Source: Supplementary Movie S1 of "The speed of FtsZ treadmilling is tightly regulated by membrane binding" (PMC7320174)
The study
The authors use purified E. coli FtsZ fused to YFP and a membrane-targeting sequence (FtsZ-YFP-mts), which binds membrane without partner proteins. They alter its membrane anchor, GTPase domain or C-terminal linker and film the protein on flat supported lipid bilayers. There are no cells.

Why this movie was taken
It belongs to the GTPase-domain experiments. The text cites it for the variant carrying the D212G point mutation; the file's own caption gives only the movie number. Protein (0.2–0.5 µM) with 4 mM GTP and 5 mM Mg2+ was placed on an E. coli polar lipid bilayer and imaged by TIRF microscopy. Single greyscale panel: brighter means more YFP-tagged FtsZ at or near the membrane. The printed clock runs from 00:00 to 05:00 over 101 frames; read as min:s, this is about 3 s per frame, matching one of the intervals given in the methods. Scale bar 1 µm.

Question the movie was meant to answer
What structures, if any, does this variant form on the membrane, and how do they behave over time?

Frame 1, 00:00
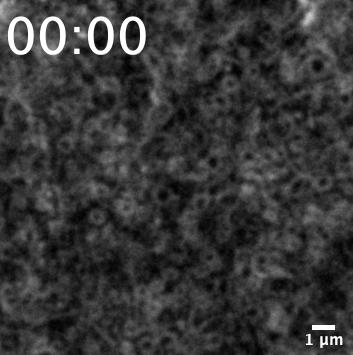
FtsZ, the bacterial tubulin relative that builds the division ring, polymerises head to tail when it binds GTP. Each GTPase site forms between two subunits: one supplies the nucleotide pocket, and its neighbour's T7 loop supplies catalytic residues, including D212. In earlier biochemical work, D212 substitutions greatly reduced hydrolysis while still allowing polymerisation. Here the mts anchors the protein directly to the bilayer, replacing FtsA and ZipA, so filament behaviour reflects FtsZ, its anchor and nucleotide alone. In wild-type FtsZ-YFP-mts, hydrolysis helps keep the two filament ends kinetically different; subunits join at one end and leave the other, and curved filaments treadmill as rotating rings. The experiment asks whether D212G filaments still assemble and, if so, whether they turn over or circulate.

At clock zero the variant has already assembled on the membrane, so initial nucleation lies outside the movie. FtsZ forms a crowded mesh of small rings and arcs, many roughly 0.6–0.9 µm across with dark centres, plus a few longer, brighter strands that are probably bundled filaments. The rings suggest that the mutant retains intrinsic filament curvature. A single frame cannot show whether they are treadmilling or static.

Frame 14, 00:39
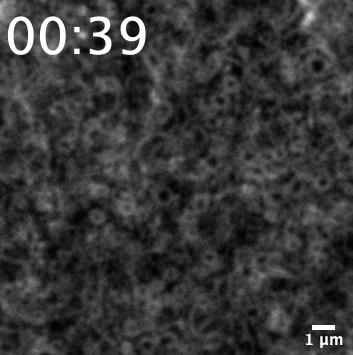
D212G filaments hold their shape and place for 39 s: nearly all dark-centred rings can be matched one to one, the branched bright strands keep their course, and the wide curved outline beside the lower end of the central strand is the same one seen at clock zero. The one visible trend is small. The isolated ring and the brighter ring next to it begin to lose their dark centres, because the middle brightens while the rim keeps its intensity. FtsZ is probably adding inside these rings or the filaments are tightening inward.

Wild-type FtsZ-YFP-mts rings treadmill at a mean of about 34 nm/s (PMC5979038), enough to carry a bright sector roughly half way round a 0.8 µm ring in this time. No sector circulates here, which fits weak hydrolysis leaving subunits mostly GTP-bound and slow to leave; another GTPase-deficient variant, T108A, also made rings that did not appear to rotate (PMC5979038). Staying in place alone would not exclude treadmilling, because subunits can circulate unseen through a stationary, evenly labelled ring.

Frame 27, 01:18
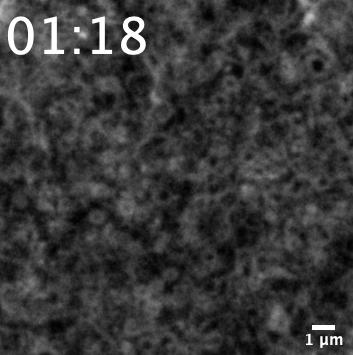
The D212G network still holds its layout after 78 s, so these assemblies are not drifting freely across the bilayer. The dark-centred ring near the bright patch, the branched central strand and the wide curved outline below it all remain. A diagonal filament forms one side of that outline; its far rim looks weaker for a few seconds near 01:00 and is traceable again by 01:18, so I do not count this as remodelling.

The clearer change is in single small rings. The isolated ring and its bright neighbour stay put, but their dark centres keep brightening while their rims hold steady. Overall signal has not fallen, so bleaching does not explain the loss of ring contrast. Slight defocus contributes, and slow addition of FtsZ inside the rings, or inward tightening, probably accounts for the rest.

No bright sector travels around a ring, although wild-type-like treadmilling could have completed about one turn by now. This strengthens the case for slow turnover, but evenly labelled rings could still hide subunit flow.

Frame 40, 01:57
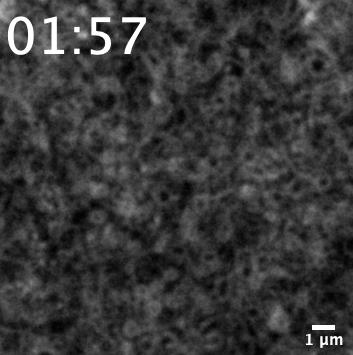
The D212G network keeps its main bundles for another 39 s. The central strand and its bright node hold their intensity at 01:57, and the left strand dims by only several per cent. The fine mesh softens gradually up to about 01:36 and is crisp again from about 01:42; this is focus drift and recovery, so it says nothing about filaments leaving. The curved outline below the node, the isolated ring and the dark-centred ring near the bright patch all stay in place.

With focus recovered, the isolated ring and its bright neighbour are still shallower than at the start: their centres are brighter although their rims have not dimmed. That argues for real, slow filling of small rings. I still see no sector circulating or strand end advancing. Stable bundles, slow local filling and no visible directional motion fit impaired GTP hydrolysis, but intensity alone does not measure subunit exchange.

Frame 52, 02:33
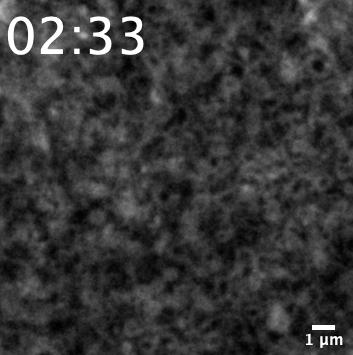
The D212G filaments keep their layout while FtsZ increases locally. From about 02:06 the lower end of the curved strand at the left becomes a brighter, tapered patch, roughly 10% above its level at 01:57, and the strand above it brightens by a similar amount. Bleaching cannot do this, so filaments there are probably packing side by side or recruiting protein. The gain is not general: the upper part of the central strand dims by about a tenth over the same interval, while the node holds. Protein is being redistributed slowly between stationary bundles.

The dark-centred ring near the bright patch stays open. The isolated ring stays in place but its dark centre becomes shallower and is hard to see at 02:33; its middle is now almost as bright as its rim. Part of that last step is defocus, since the whole fine mesh softens, but the filling had been progressing before it. The patch does not advance along the strand, and no sector circulates. Slow local change without visible direction still fits weak hydrolysis, though subunit exchange remains unmeasured.

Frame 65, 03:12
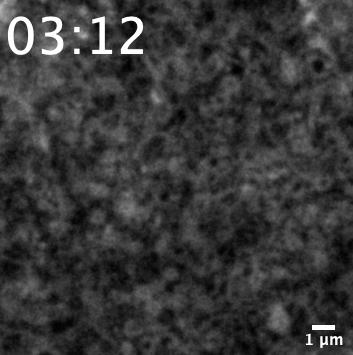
Small D212G rings finish filling in during these 39 s while the larger structures stay as they were. Focus recovers at about 02:36 and the isolated ring again shows a faint dark centre, weaker than before, which is almost gone by about 03:03; the ring is then a compact disc in the same place. Its bright neighbour has become a solid patch in the same way. Because the rims persist, this is not ring loss. FtsZ probably accumulates inside, or curved filaments tighten below what the microscope resolves.

The tapered patch on the left strand keeps the protein it gained; its softer look at 03:12 comes as the whole mesh loses focus. The upper central strand is traceable but has not regained its earlier brightness. Below the node, filaments still outline the dark area about 1 µm across that was there from the start, now as a cleaner oval because the faint material crossing it is less evident.

The dark-centred ring near the bright patch is unchanged after more than three minutes, and I see no circulating sector or advancing tip. That persistence fits long-lived, GTP-rich filaments, but it does not measure subunit exchange.

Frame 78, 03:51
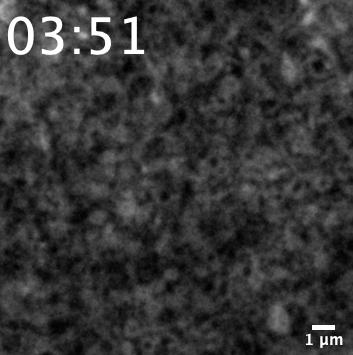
The D212G filaments remain a long-lived network with no sign of wild-type-like circulation. The dark-centred ring near the bright patch, the node on the central strand and the tapered patch on the left strand all stay in place through 03:51, and the patch keeps nearly all of its protein.

The slow changes are local gains and losses of contrast. The isolated ring stays a filled disc even after focus recovers at about 03:18, so its closed centre is not a focus effect. The upper left strand stands out less after about 03:30: the strand itself dims slightly, while the area it encloses stays much brighter than at the start. The bright cap above the dark-centred ring gains intensity and becomes more compact, suggesting protein collecting there or filaments packing more closely. The oval outline below the node and the rounded dark gap about 1 µm across beside the node, bounded by a thin arc, were both present from the first frames and persist here; the oval's rim softens by 03:51 as focus drifts again. Filaments therefore keep these spaces open for minutes, which argues for stable contacts in the surrounding mesh.

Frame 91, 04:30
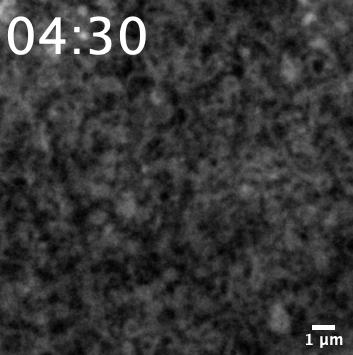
The D212G layout changes little over these 39 s, so the network outlasts by several-fold the 80 s or so that wild-type-like treadmilling would need to circle the larger rings here. The node, the oval outline below it and the dark gap beside it all stay in place. I see no circulating sector or advancing tip.

Contrast nevertheless declines in several bundles. The node, the thin strand above it and the tapered patch on the left strand each dim by about a tenth while the average over the mesh holds, so this is not simply uniform bleaching; some filaments may be leaving the bundles for the surrounding mesh. The dark-centred ring near the bright patch also begins to change for the first time: its centre brightens and its rim dims slightly, even after focus recovers at about 04:06. Slow addition of FtsZ inside the ring is likely, as in the smaller rings that filled earlier. Poor hydrolysis would plausibly make such exchange slow, but subunits could still move unseen.

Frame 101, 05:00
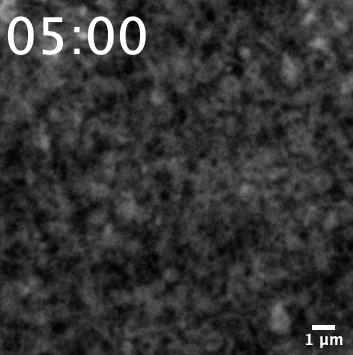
FtsZ fills the dark gap beside the node, the most abrupt local change of the movie. The gap is still dark at 04:36, but by 04:45 its interior is more than half as bright again, and it stays brighter to 05:00. The fine mesh keeps its sharpness over that step and the dark slit on the other side of the node stays dark, so defocus does not explain it. Filaments may have swung in from the arc that bounded the gap, or protein may have bound there from solution; if the gap was a bilayer defect, lipid could have spread into it first. The frames cannot separate these.

Elsewhere the network adjusts slowly. The dark-centred ring near the bright patch keeps its place, but its centre goes on brightening and its rim dimming, so it is much less distinct at 05:00. The bright cap above it gains intensity. The tapered patch stays in place near its opening brightness.

Over five minutes, then, this variant assembles curved filaments and small rings but shows no circulating sector or advancing tip. The likely reason is that poor hydrolysis leaves GTP-rich subunits slow to depart, removing the drive for treadmilling. Single-molecule tracking or photobleaching recovery would be needed to test for hidden subunit exchange.

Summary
FtsZ polymerises head to tail on GTP. In the wild type, hydrolysis keeps filament ends different, so curved filaments treadmill as rotating rings. D212 lies in the T7 loop that completes the neighbouring subunit's active site, and in earlier work D212 substitutions strongly reduced hydrolysis but allowed assembly. Here the variant is already a crowded mesh at 00:00, with dark-centred rings and a few longer strands. The layout then persists: about four in five of the ring-like dark centres seen at the start are still found in place at 05:00, where chance would give about one in three.

The change that accumulates is filling. The isolated ring and its bright neighbour lose their dark centres between 00:00 and about 03:00 while their rims remain, and both end as compact spots in the same places. The larger dark-centred ring stays open until about 04:00, then begins to fill. The gap beside the node fills abruptly between 04:36 and 04:45. The patch on the left strand brightens by about a tenth around 02:30, then slowly returns towards its earlier level. Focus softens and recovers repeatedly, but blur of that size is too small to close the small rings. Poor hydrolysis probably keeps the network stable.

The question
The movie answers partly. It shows clearly that D212G, with GTP on this membrane, forms curved filaments, small rings and some bundle-like strands (best at 00:00 and 01:42). It also shows that the larger landmarks stay put for five minutes. No bright sector circulates: across 79 rings followed through the movie there is no preferred direction of motion, although a sector only 5% brighter than its rim would show on average at speeds down to about 5 nm/s. Wild-type rings move at about 34 nm/s (PMC5979038), which would circle these rings in roughly 40–80 s, and sectors visibly sweep round rings in companion movies of the same paper. Flow through evenly labelled rings could still be missed. Subunit exchange is not measured, and without a wild-type control identified here the mutation cannot be proved the cause. The result resembles the GTPase-deficient T108A variant, whose rings did not appear to rotate and whose subunits hardly exchanged (PMC5979038).

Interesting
Small rings become solid spots without moving. FtsZ may add inside them because slow-leaving subunits accumulate, or GTP-rich filaments may coil tighter than the microscope resolves. I am fairly sure of the pattern, not the cause. Super-resolution imaging, or a second label added late, would separate new protein from tightening.

The gap beside the node has a thin filament arc as its border from the first frames, stays dark for more than four minutes, then fills within about 9 s. Filaments may have been excluded by a bilayer defect that healed, or the arc may have given way. Confidence is high for the event and low for the cause; a membrane dye would show whether lipid was missing.

Stationary bright patches gain contrast: the cap above the dark-centred ring brightens by about a fifth, and the lower-right patch loses its small internal hole by about 02:45. Meanwhile the average signal falls by only a few per cent, so protein may be redistributing within the mesh more than accumulating. Bundling or lipid clumps that collect protein could both do this. Two-colour imaging with labelled lipid, plus photobleaching recovery, would separate these.

